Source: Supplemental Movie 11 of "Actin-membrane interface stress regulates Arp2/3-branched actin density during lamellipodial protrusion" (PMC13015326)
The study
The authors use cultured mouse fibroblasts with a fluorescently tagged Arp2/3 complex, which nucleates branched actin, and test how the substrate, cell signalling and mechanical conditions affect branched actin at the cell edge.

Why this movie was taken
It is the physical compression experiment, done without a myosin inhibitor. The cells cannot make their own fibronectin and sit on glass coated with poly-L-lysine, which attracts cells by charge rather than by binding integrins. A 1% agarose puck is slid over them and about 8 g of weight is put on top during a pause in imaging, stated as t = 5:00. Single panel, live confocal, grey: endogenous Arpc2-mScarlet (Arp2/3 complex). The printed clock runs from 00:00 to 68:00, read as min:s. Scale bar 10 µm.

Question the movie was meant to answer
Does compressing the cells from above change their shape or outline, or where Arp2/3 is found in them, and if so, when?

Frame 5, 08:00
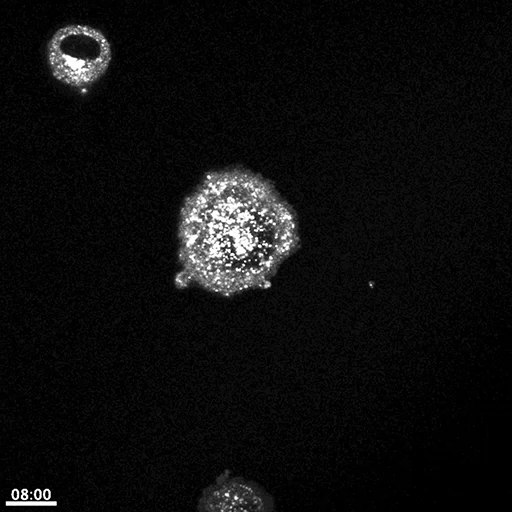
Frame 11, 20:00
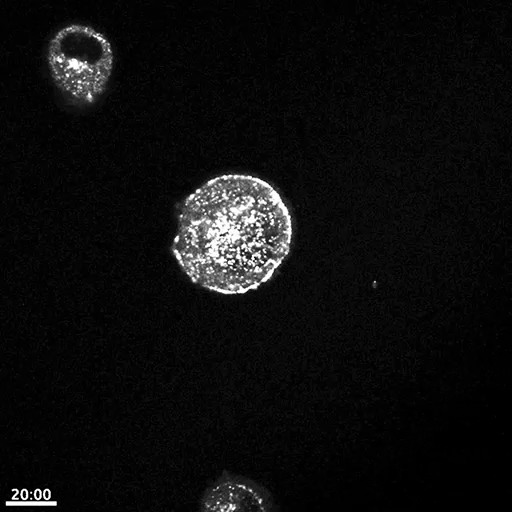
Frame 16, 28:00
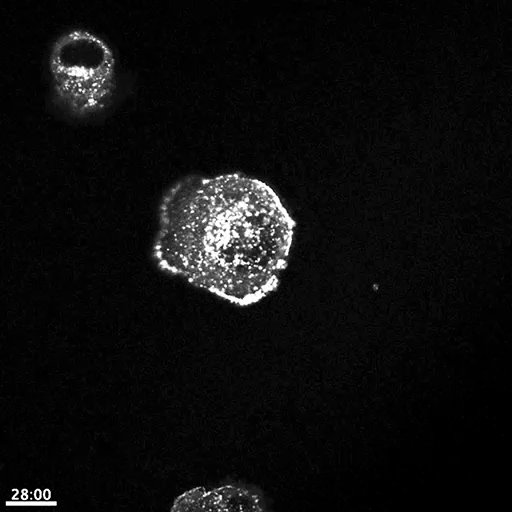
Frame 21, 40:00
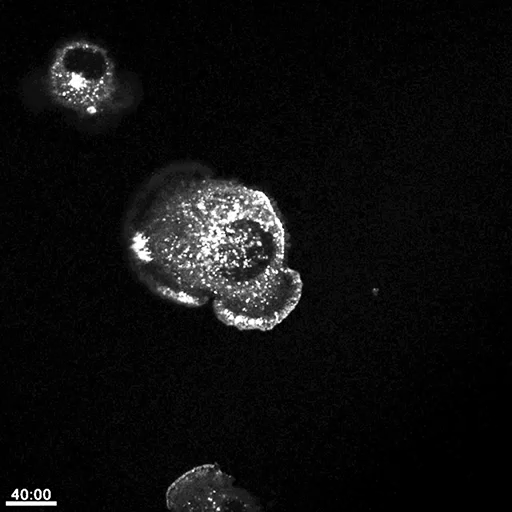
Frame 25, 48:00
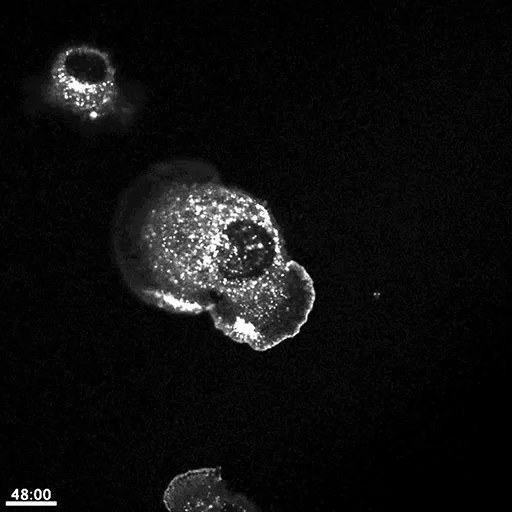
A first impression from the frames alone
The first spreading breaks out where the Arpc2 rim is weakest, while a well-rimmed flank later draws in. Frames: the rim forms first on the lower and nuclear side and is near-continuous there by 20:00, with gaps opposite. The first lobes emerge through the gap side at 24:00. The nuclear flank keeps a rim to about 40:00 yet does not advance and then draws in. The lower margin does advance with a strong band, so the inversion is regional. Inference: a thin Arp2/3 line on a rounded edge may support a taut cortex or be outweighed by contraction, and the breakout may start as pressure-driven flow at a weak cortex that Arp2/3 occupies later.

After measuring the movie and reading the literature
Squeezed cell spreads partly through a rim gap
In one fibroblast squeezed under agarose, one of three spreading lobes emerged where the bright Arp2/3 line at the cell edge was interrupted, and a brightly lined edge beside the nucleus slowly drew in, but the other two lobes grew from brightly lined edge, so a missing line is not the rule.

A fibroblast squeezed under agarose becomes a disc, then breaks its symmetry. The first reader proposed that it breaks out where the Arp2/3 line at its edge is weakest, while a well-lined flank draws in. What cannot be tested here comes first: there is no F-actin, myosin, membrane or z data, so cortex strength and pressure remain inference. What could be tested, local Arp2/3 against edge velocity, does not support a rule.

Of three lobes in the measured cell, one starts at a gap. Between 16:00 and 20:00 the line is strong on the nuclear side and patchy opposite, and the first advance is on the patchy side. The upper-left edge peak is 78 against 250 on the right flank, but faint material already lies outside the old line. The lower-left lobe had a sharp line (244) first. The lower margin advances 1.2-1.6 µm per interval with the strongest line of all. The weakest arc at 16:00 became the cleft. The nuclear flank does draw in, by about 4 µm raw and 3.6 µm drift-corrected by 48:00, and keeps its line to about 40:00.

The correlation has no stable sign. Band intensity gives positive values, and normalised to the interior it exceeds all 35 rotations, opposite to the claim. Edge peak gives means from +0.07 to -0.20, down to -0.47 early, where 3 to 15 of 23 rotations are as low. The breakout's match to weak rim is equalled by 0 to 5 of 23 rotations. Blebbistatin shows the ordinary positive link in 13 of 14 intervals, and two other uncompressed movies show no inverse rule.

Arp2/3 does not settle in the upper-left lobe: its edge signal falls threefold while it advances. That lobe also blurs while the lower edge sharpens, so it may lie above the focal plane. By eye, the top-left cell also grows a dim lobe away from its nucleus, while the cut-off bottom cell advances with a bright rim.

The paper reports spreading and average enrichment at the largest protrusion. Its only figure of this experiment shows this cell before and at 68 min, without discussing regional differences; Figs 3 and 4 do not plot this either. The nearest paper opened shows load-induced blebs in Dictyostelium under agarose. What remains new is one fibroblast that may spread with Arp2/3-poor and Arp2/3-rich edges at once. A z-stack with F-actin and membrane labels, taken every few seconds, would settle it.

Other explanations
1. Optical geometry or focal plane (about 35%; may coexist). A steep wall gives a thin bright line in one plane, and a lobe above the plane looks dim. For: the left edge blurs as it dims (20-80% rise 0.6 to 1.0-1.25 µm while the bottom sharpens to 0.35 µm); the other dim lobe is in the top-left cell, which has a different apparent plane, and both lie toward the upper left of the field (by eye). Against: both sides are sharp at 20:00 (0.45-0.6 µm).
2. Ordinary Arp2/3-led protrusion everywhere (about 10%). For: the lower-left and lower lobes (2 of 3), and positive band correlations. Against: the upper-left lobe.
3. Chance pairing of one gap with one direction of symmetry breaking (about 10%). For: 0 to 5 of 23 rotations are as low, one cell, one breakout.
4. Drift as sole cause of flank retraction: rejected; the 30° ray shortens 4.2 µm raw and 3.6 µm registered by 48:00. If the speck is attached to a sliding puck, this correction is imperfect.
5. Bleaching or gain: cannot explain opposite changes in sectors of one frame.

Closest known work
NEAREST, passages opened: PMC7007555. Load under agarose switches Dictyostelium to blebs within 10 s, with myosin II at the cortex and bleb membrane first free of F-actin. Same: agarose load and edge advance not led by actin. Differs: amoeba, seconds, F-actin scar seen, no Arp2/3 rim map. What is left as new: a labelled endogenous Arp2/3 rim in one compressed mammalian fibroblast, with a gap at the start of 1 of 3 lobes.
PMC4072770 (passages opened): Arp2/3 inhibition weakens cortex-membrane coupling, blebbing at about 45 Pa, edges still protrude. Differs: drug-wide loss, not a natural local gap.
PMC5923236 (passages opened): Arp3 rises at protrusion onset, or about 50 s before it in accelerating protrusions; positive local link. Differs: lamellipodia, fast sampling.
Abstract or opening only: PMC7028084 (lower Arp3 triggers T-cell blebbing), PMC5532237 (bleb site from contour), PMC4110400 (cortex nucleators), PMC7882613 (enhanced spreading of Arp3-depleted cells).
No paper found maps a rim gap to breakout of a compressed fibroblast; the search covered open titles and abstracts only.

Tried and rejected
Local rim against edge velocity, raw and registered, several thresholds and lags of -4 to +4 images: no stable sign; band metrics positive, peak metric near zero to negative. Rotation null for the breakout: suggestive only, 0-5 of 23. Drift as sole cause of flank retraction: rejected. Lasting Arp2/3 occupation of the first lobe: not seen. General inverse rule in other movies: not seen.

